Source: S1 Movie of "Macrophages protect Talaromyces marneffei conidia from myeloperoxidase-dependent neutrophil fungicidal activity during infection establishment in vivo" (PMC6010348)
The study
The authors inject conidia (spores) of the fungal pathogen Talaromyces marneffei into living, transparent zebrafish embryos and study how two kinds of white blood cell, macrophages and neutrophils, interact with them early in infection.

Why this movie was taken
It is part of the live imaging of first encounters between leukocytes and conidia after local inoculation into a somite (trunk muscle block) of an anaesthetised embryo about 52 h old, at 28°C. Red is mCherry in macrophages (mpeg1:mCherry). Blue is calcofluor, which stained the conidia before injection. The caption names only the macrophage line, but a green channel is also present; the related figure uses embryos that also carry mpx:EGFP, so green is most likely EGFP in neutrophils. Single panel, confocal z-stack time-lapse. The printed clock runs from 1 to 31 min; its zero point is not stated. Scale bar 10 µm. That this file matches the caption is inferred from file order and is not fully certain.

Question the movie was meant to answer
How do labelled leukocytes behave around conidia after inoculation, and what, if anything, happens between the cells and the conidia?

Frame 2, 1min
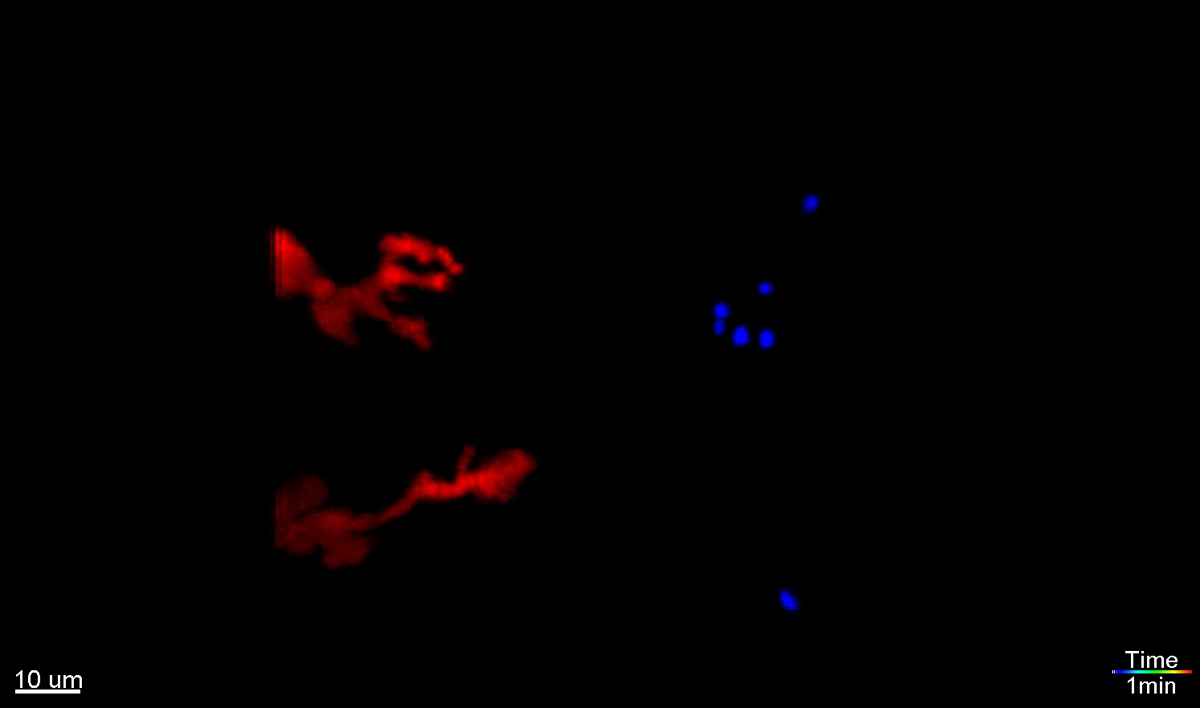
The system is an early fungal infection: *T. marneffei* conidia lie in living embryonic muscle, within reach of the innate immune cells that patrol it. At about 52 h the embryo has no mature adaptive immunity, so defence depends on macrophages and neutrophils. From other work, both crawl by actin-driven protrusion, steer by chemical cues from microbes and damaged tissue, and engulf particles through receptors for wall sugars such as β-glucan. Macrophages matter especially here because in mammals this fungus can survive and grow inside them. The movie tests which cells reach the spores, and whether contact ends in uptake or something else.

At 1 min no contact has occurred. Seven or so compact conidia, a few micrometres across with calcofluor bound to their wall polysaccharides, sit as a loose group of five plus two outliers, with no hyphal outgrowth. Two mCherry-positive macrophages lie roughly 35–40 µm from the group. One extends several branched arms; the other has a thin stalk joining its rear mass to a broad front lobe. Both have protrusions facing the spores, which fits exploration or early chemotaxis, but one frame cannot show movement, and the imaged volume cuts off their far sides. No EGFP signal is visible, so no labelled neutrophil is evident here yet.

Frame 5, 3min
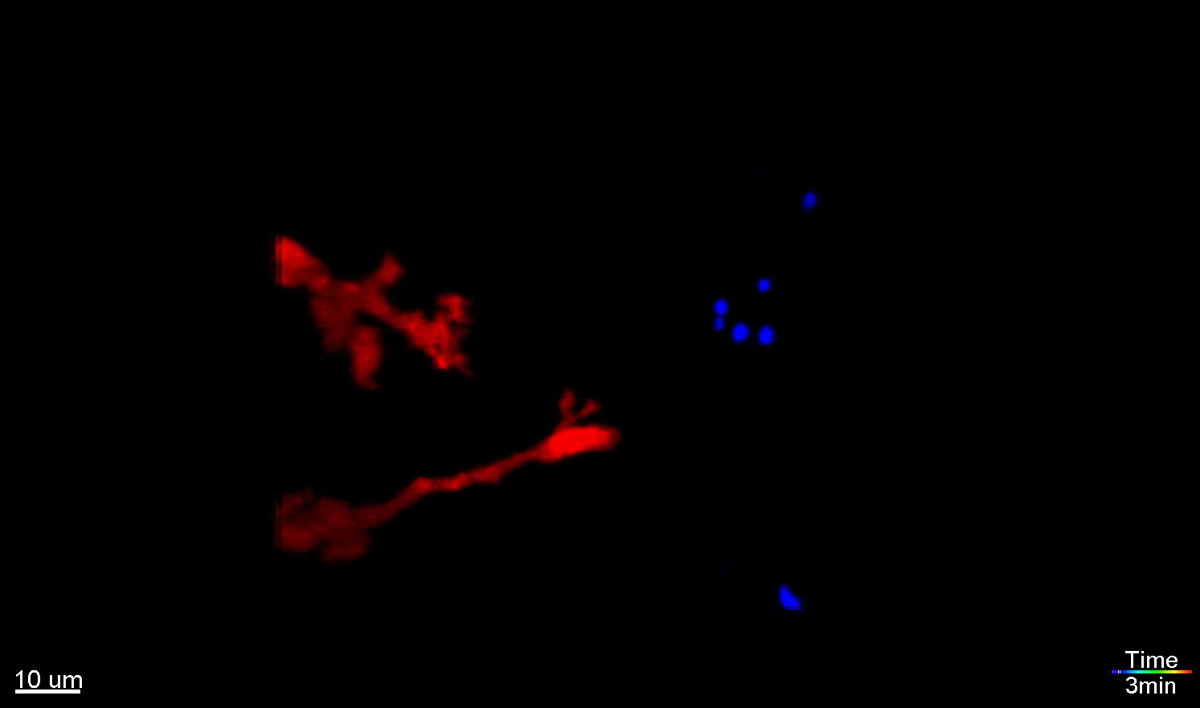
The lower macrophage is now migrating toward the spores. Its leading tip advances about 13 µm in roughly 2 min, closing to about 23 µm from the main conidial group, while its dim rear mass stays put. The tip goes first; the thicker part behind it then moves up and merges into a compact, mCherry-rich front, leaving a long, thin tether. That order suggests actin-driven protrusion followed by forward squeezing of cytoplasm, and probably the nucleus, through a narrow tissue path. The stationary rear could be an unretracted tail or a second, overlapping macrophage. Two fine new side branches at the front point roughly toward the group, probably sampling cues.

The upper macrophage repolarises rather than travels: it withdraws its forked upper arm while the lower arm branches and a blunt lobe extends sideways. Its reach barely changes. The conidia stay in place, untouched. Directed advance by one cell favours chemotaxis, but tissue-guided patrol remains possible.

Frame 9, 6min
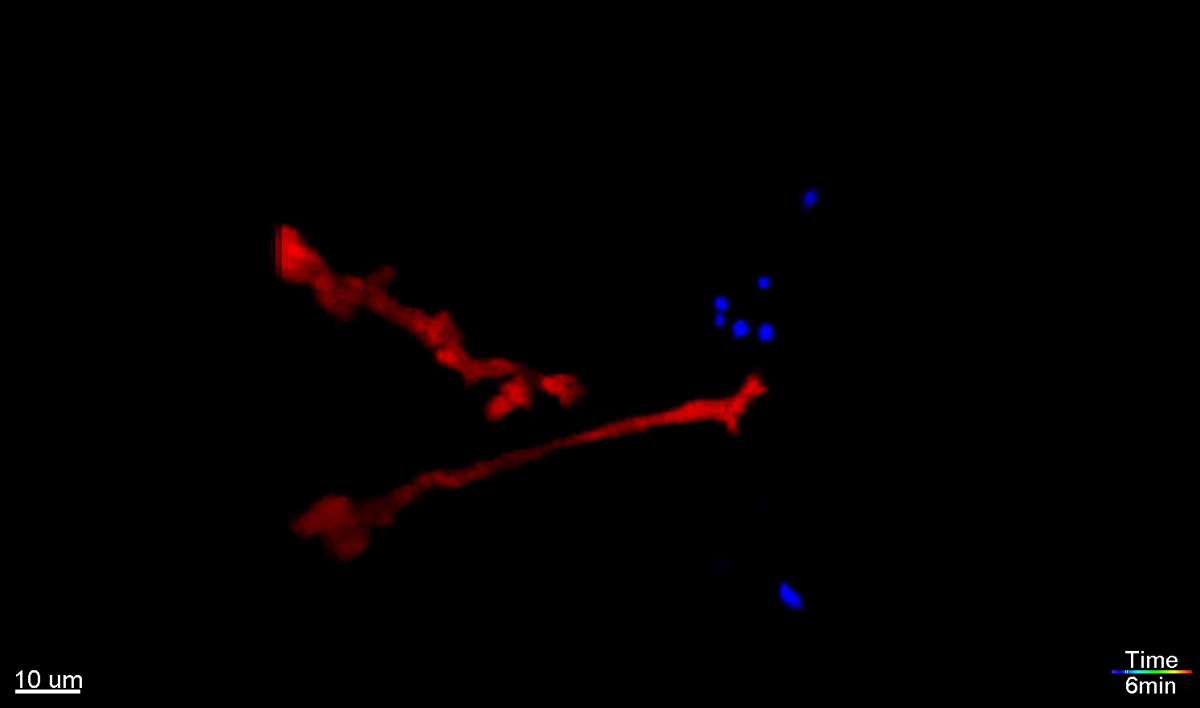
The lower macrophage speeds up and brings its front almost to the spores. Its tip advances about 24 µm in about 3 min, then bends toward the main group, leaving a projected gap of roughly 6–7 µm. The front repeatedly forks, keeps one prong and loses the others, as expected if competing actin-rich protrusions are selected by local cues or tissue gaps. The late turn toward the conidia strengthens the case for chemotaxis but doesn't prove it.

The cell now spans over 70 µm. Its tether has thinned, and the far edge of the rear mass is starting to draw inward, favouring an attached trailing body over a separate macrophage. As most bulk remains there and the front swelling has spread out, my earlier guess that the nucleus had moved forward is unsupported.

The upper macrophage now commits too: it withdraws its side lobe and upper fork while one branching arm extends about 17 µm, obliquely toward the spores. The conidia remain untouched, and no EGFP-positive neutrophil is visible.

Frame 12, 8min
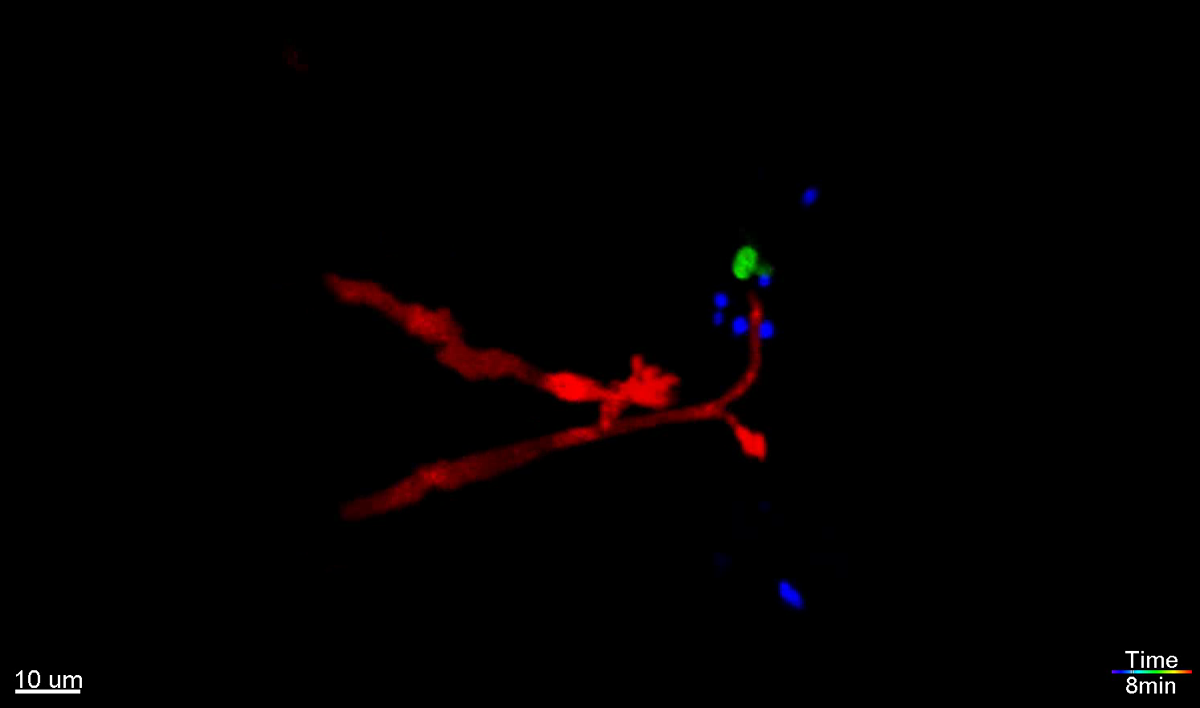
The lower macrophage reaches the spores just as a probable neutrophil arrives. The macrophage pushes a slender arm about 13 µm further, between two conidia and deep into the main group, the first apparent contact, although overlap in projection could mimic touch. The conidia keep their places and show no clear sign of engulfment. A second prong survives, swells at its tip and points away from the group, so the cell is still exploring.

Behind, its rear mass shrinks away while the tether thickens. This confirms one attached cell, with its trailing body now flowing into the shaft, probably driven by actomyosin contraction.

The upper macrophage now truly travels: its branches merge into an mCherry-rich front that advances about 14 µm and ruffles, while its rear retracts. A side branch meets the other macrophage's shaft, at least in projection.

An EGFP-positive patch, only 4–5 µm across, appears beside the uppermost conidium within about a minute, probably part of a neutrophil entering from outside the imaged depth.

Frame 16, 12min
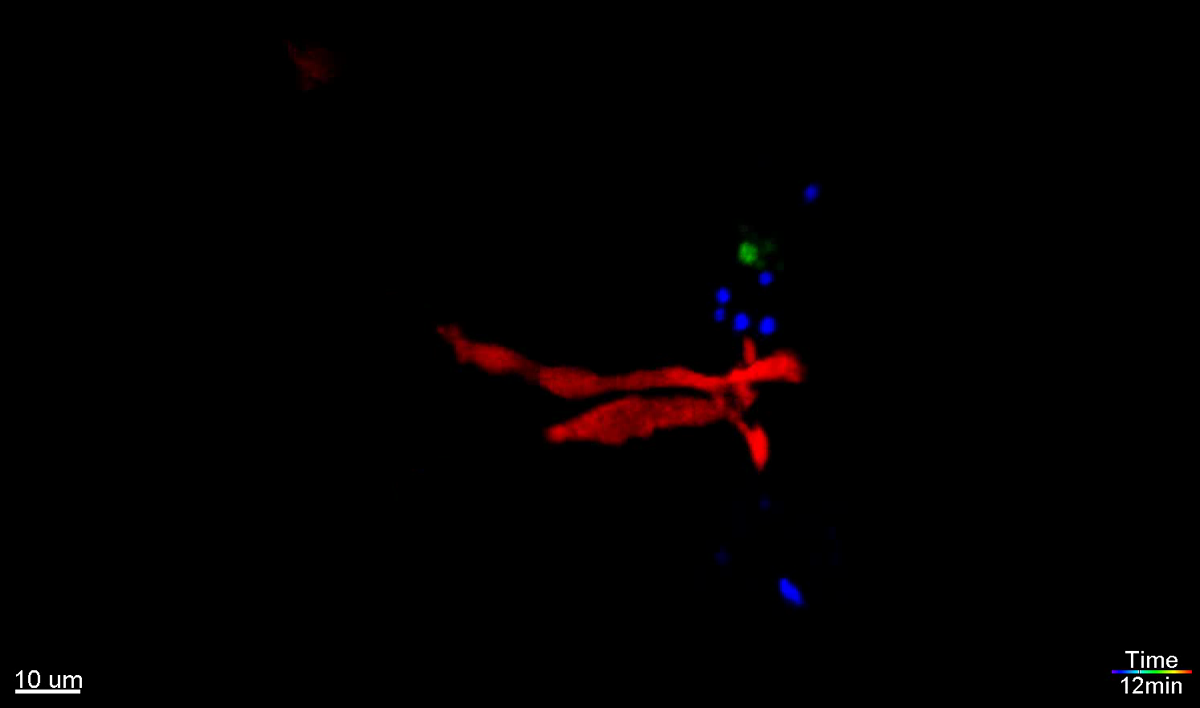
The first macrophage breaks off its contact without taking a spore. Its arm among the conidia thins and breaks into beads by 9 min, then withdraws from the group by 10 min, leaving every spore in place. Touch alone, if it was touch, did not trigger phagocytosis; receptor engagement may have been too weak, or the arm may have passed at another depth. The prong pointing away survives, while the cell's rear comes forward about 30 µm and its body thickens behind the branch point, probably by actomyosin contraction.

The second macrophage advances about 19 µm at both ends, its front passing just below the main group as it crosses the other cell's branches in projection. A short stub, which could belong to either cell, now ends 1–2 µm from a conidium.

The neutrophil overlaps the uppermost conidium at 9 min, elongates beside it, then shrinks and dims. It has not left: the paper's wider movie of the same cells (S3) shows a whole neutrophil, about 15 µm long, still over that conidium at 12 min, mostly outside the depth imaged here. The conidium doesn't move, so this fits probing, with uptake unproven. S3 also shows a third macrophage just behind these two.

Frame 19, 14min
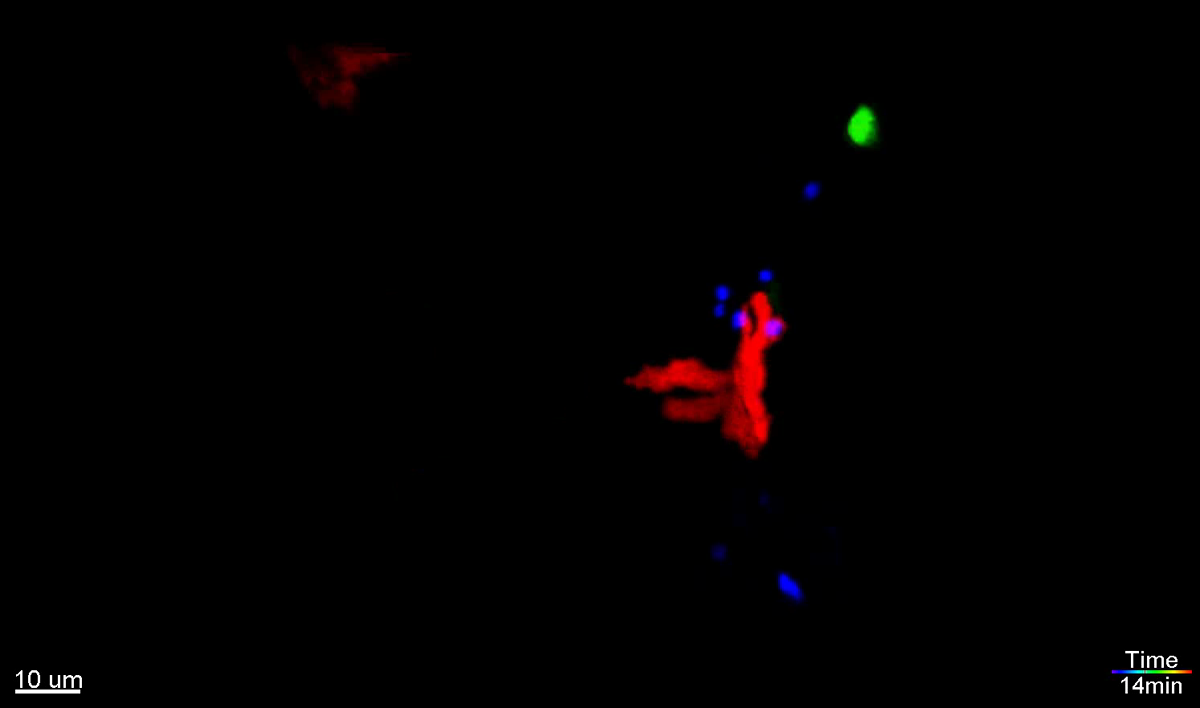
The macrophages now concentrate their protrusions on the spores, and the first plausible capture begins. The stub lengthens to reach the two nearest conidia by 13 min, then extends between them, about 7 µm in all. mCherry now overlaps one conidium and appears to rim the other, which shifts about 1 µm while its neighbours stay still. This fits an early phagocytic cup, where receptor-driven actin wraps membrane around the spore, but overlap in depth could look the same.

The competing lobe pointing past the group has been withdrawn. Both rears move up, about 28 and 18 µm, feeding cell bodies into a shared front where I can't assign the capturing arm to either cell.

The neutrophil arrives at the same spore. Faint EGFP fades above the uppermost conidium and reappears below it, about 5 µm from the spore being captured; in the wider S3 movie the neutrophil slides about 10 µm down past the group and overlaps macrophage mCherry by 14 min. A separate bright, compact EGFP-positive cell appears within about 10 µm of the upper outlier, nearly 30 µm away from this neutrophil, so it is probably a second one. Another, dim macrophage spreads in the distance.

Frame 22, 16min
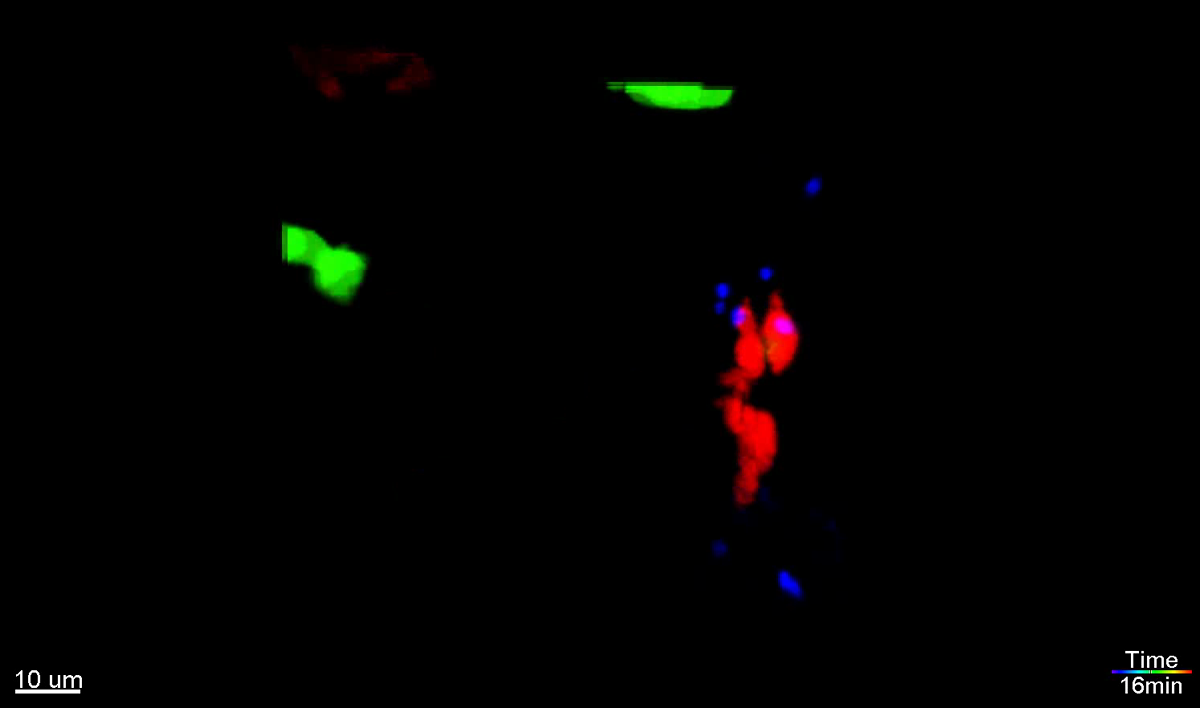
Macrophage uptake of the first conidium now looks very likely. By 15 min mCherry swells around the spore rimmed earlier, and this part rounds into a spindle about 13 µm long that separates from the shared front, at least in projection. The conidium sits inside its outline and shifts 1–2 µm one way, then back and sideways, while neighbouring spores hold still. A spore carried with the cell fits a closed phagosome better than chance overlap. The second conidium hasn't moved and is only partly covered by another tip, so its uptake is unproven.

The trailing arms pull in by about 10–15 µm, and the rest of the shared mass splits into two lobes joined by a thin link, one extending about 7 µm away from the main group. I still can't trace the spore-holding cell to either original macrophage.

The faint EGFP against the spore-holding macrophage is most likely the edge of the first neutrophil: the wider S3 movie shows its whole body pressed along this macrophage at greater or lesser depth. Two other large EGFP-positive cells enter at the edges of the imaged area. One advances about 10 µm but stays over 50 µm away; the other slides along its edge to within about 18 µm of the upper outlier.

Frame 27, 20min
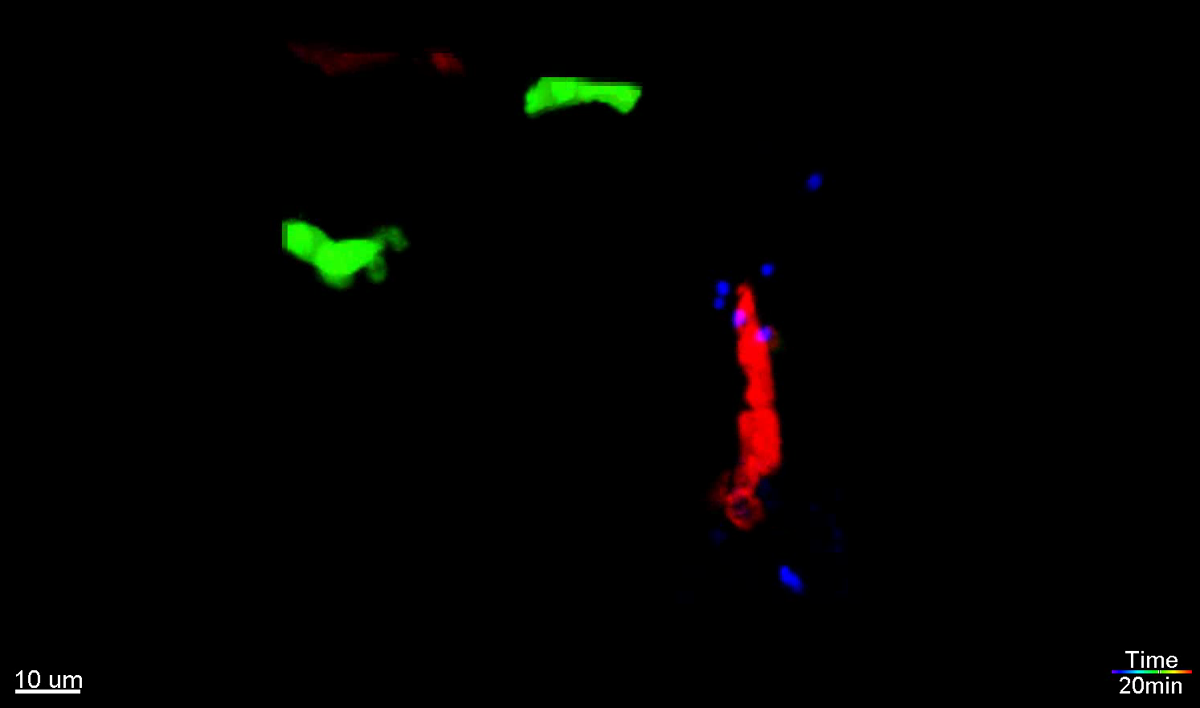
The macrophage now holds two spores, most likely. The spore-bearing spindle shrinks steadily and almost disappears by 20 min, as the adjacent mCherry-positive body lengthens to about 19 µm. Its conidium travels about 4 µm toward that body. The spindle was therefore probably a lobe of this same cell, drawn back in, although handover between two macrophages remains possible. The second conidium now moves 2–3 µm inside mCherry and mostly back while nearby free spores stay still, making its uptake likely too.

A gap of about 4 µm opened at 18 min between this cell and the rear one, then closed, which supports separate macrophages. The rear one forms ring-shaped, mCherry-edged ruffles about 5 µm wide. The faint calcofluor in the main ring appears only as the ring does, so this may be a vacuole or cup carrying dim spore material rather than a new catch.

The neutrophil stays with the spore-laden cell: EGFP flickers at the spindle's remnant, and the wider S3 movie shows its body, up to 20 µm long, alongside throughout. At the imaged edge another neutrophil swings to about 12 µm from the upper outlier at 17 min, then back. A third extends about 6 µm toward the spores but stays over 45 µm away.

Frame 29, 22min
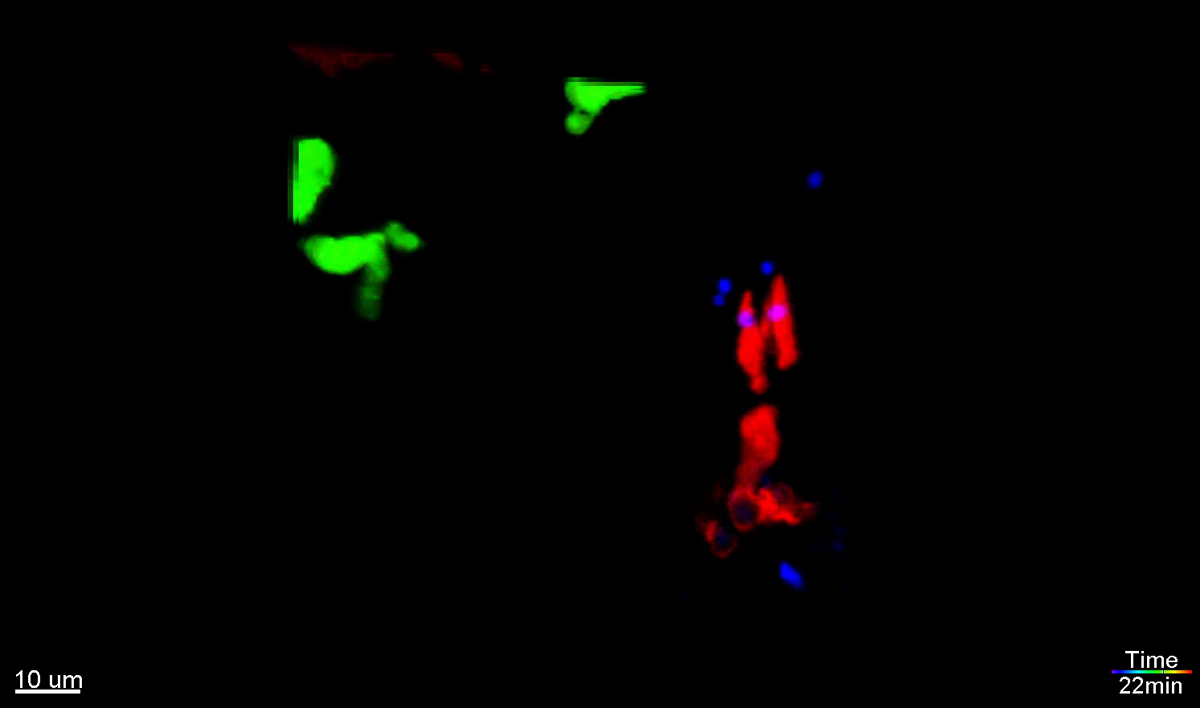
The spore-laden macrophage splits its cytoplasm into two lobes, each apparently carrying one conidium. The spindle that had almost disappeared swells back to about 14 µm, mostly after 21 min, while the neighbouring body shortens to about 15 µm. This trade-off favours one cell shifting its contents, though two cells or a lobe surfacing from depth remain possible. My earlier "drawn back in" was only temporary. The spindle's spore travels about 4 µm with it while free conidia barely move, strengthening the case for internalisation.

Behind, a new mCherry-edged ring closes around a faint calcofluor spot that was there before the membrane arrived, which favours a phagocytic cup around a dimmer or deeper spore over macropinocytosis. In the wider S3 movie this ring lies at the foot of the third macrophage, most of which is outside the depth imaged here. The rear macrophage keeps its own ring, ruffles sideways by several micrometres, and a gap of about 1.5 µm reopens between it and the front cell.

One neutrophil branches and detaches from a second EGFP-positive cell at the imaged edge, but stays about 45 µm from the main group. The nearest neutrophil gives no EGFP here now, yet S3 shows it still against the front macrophage.

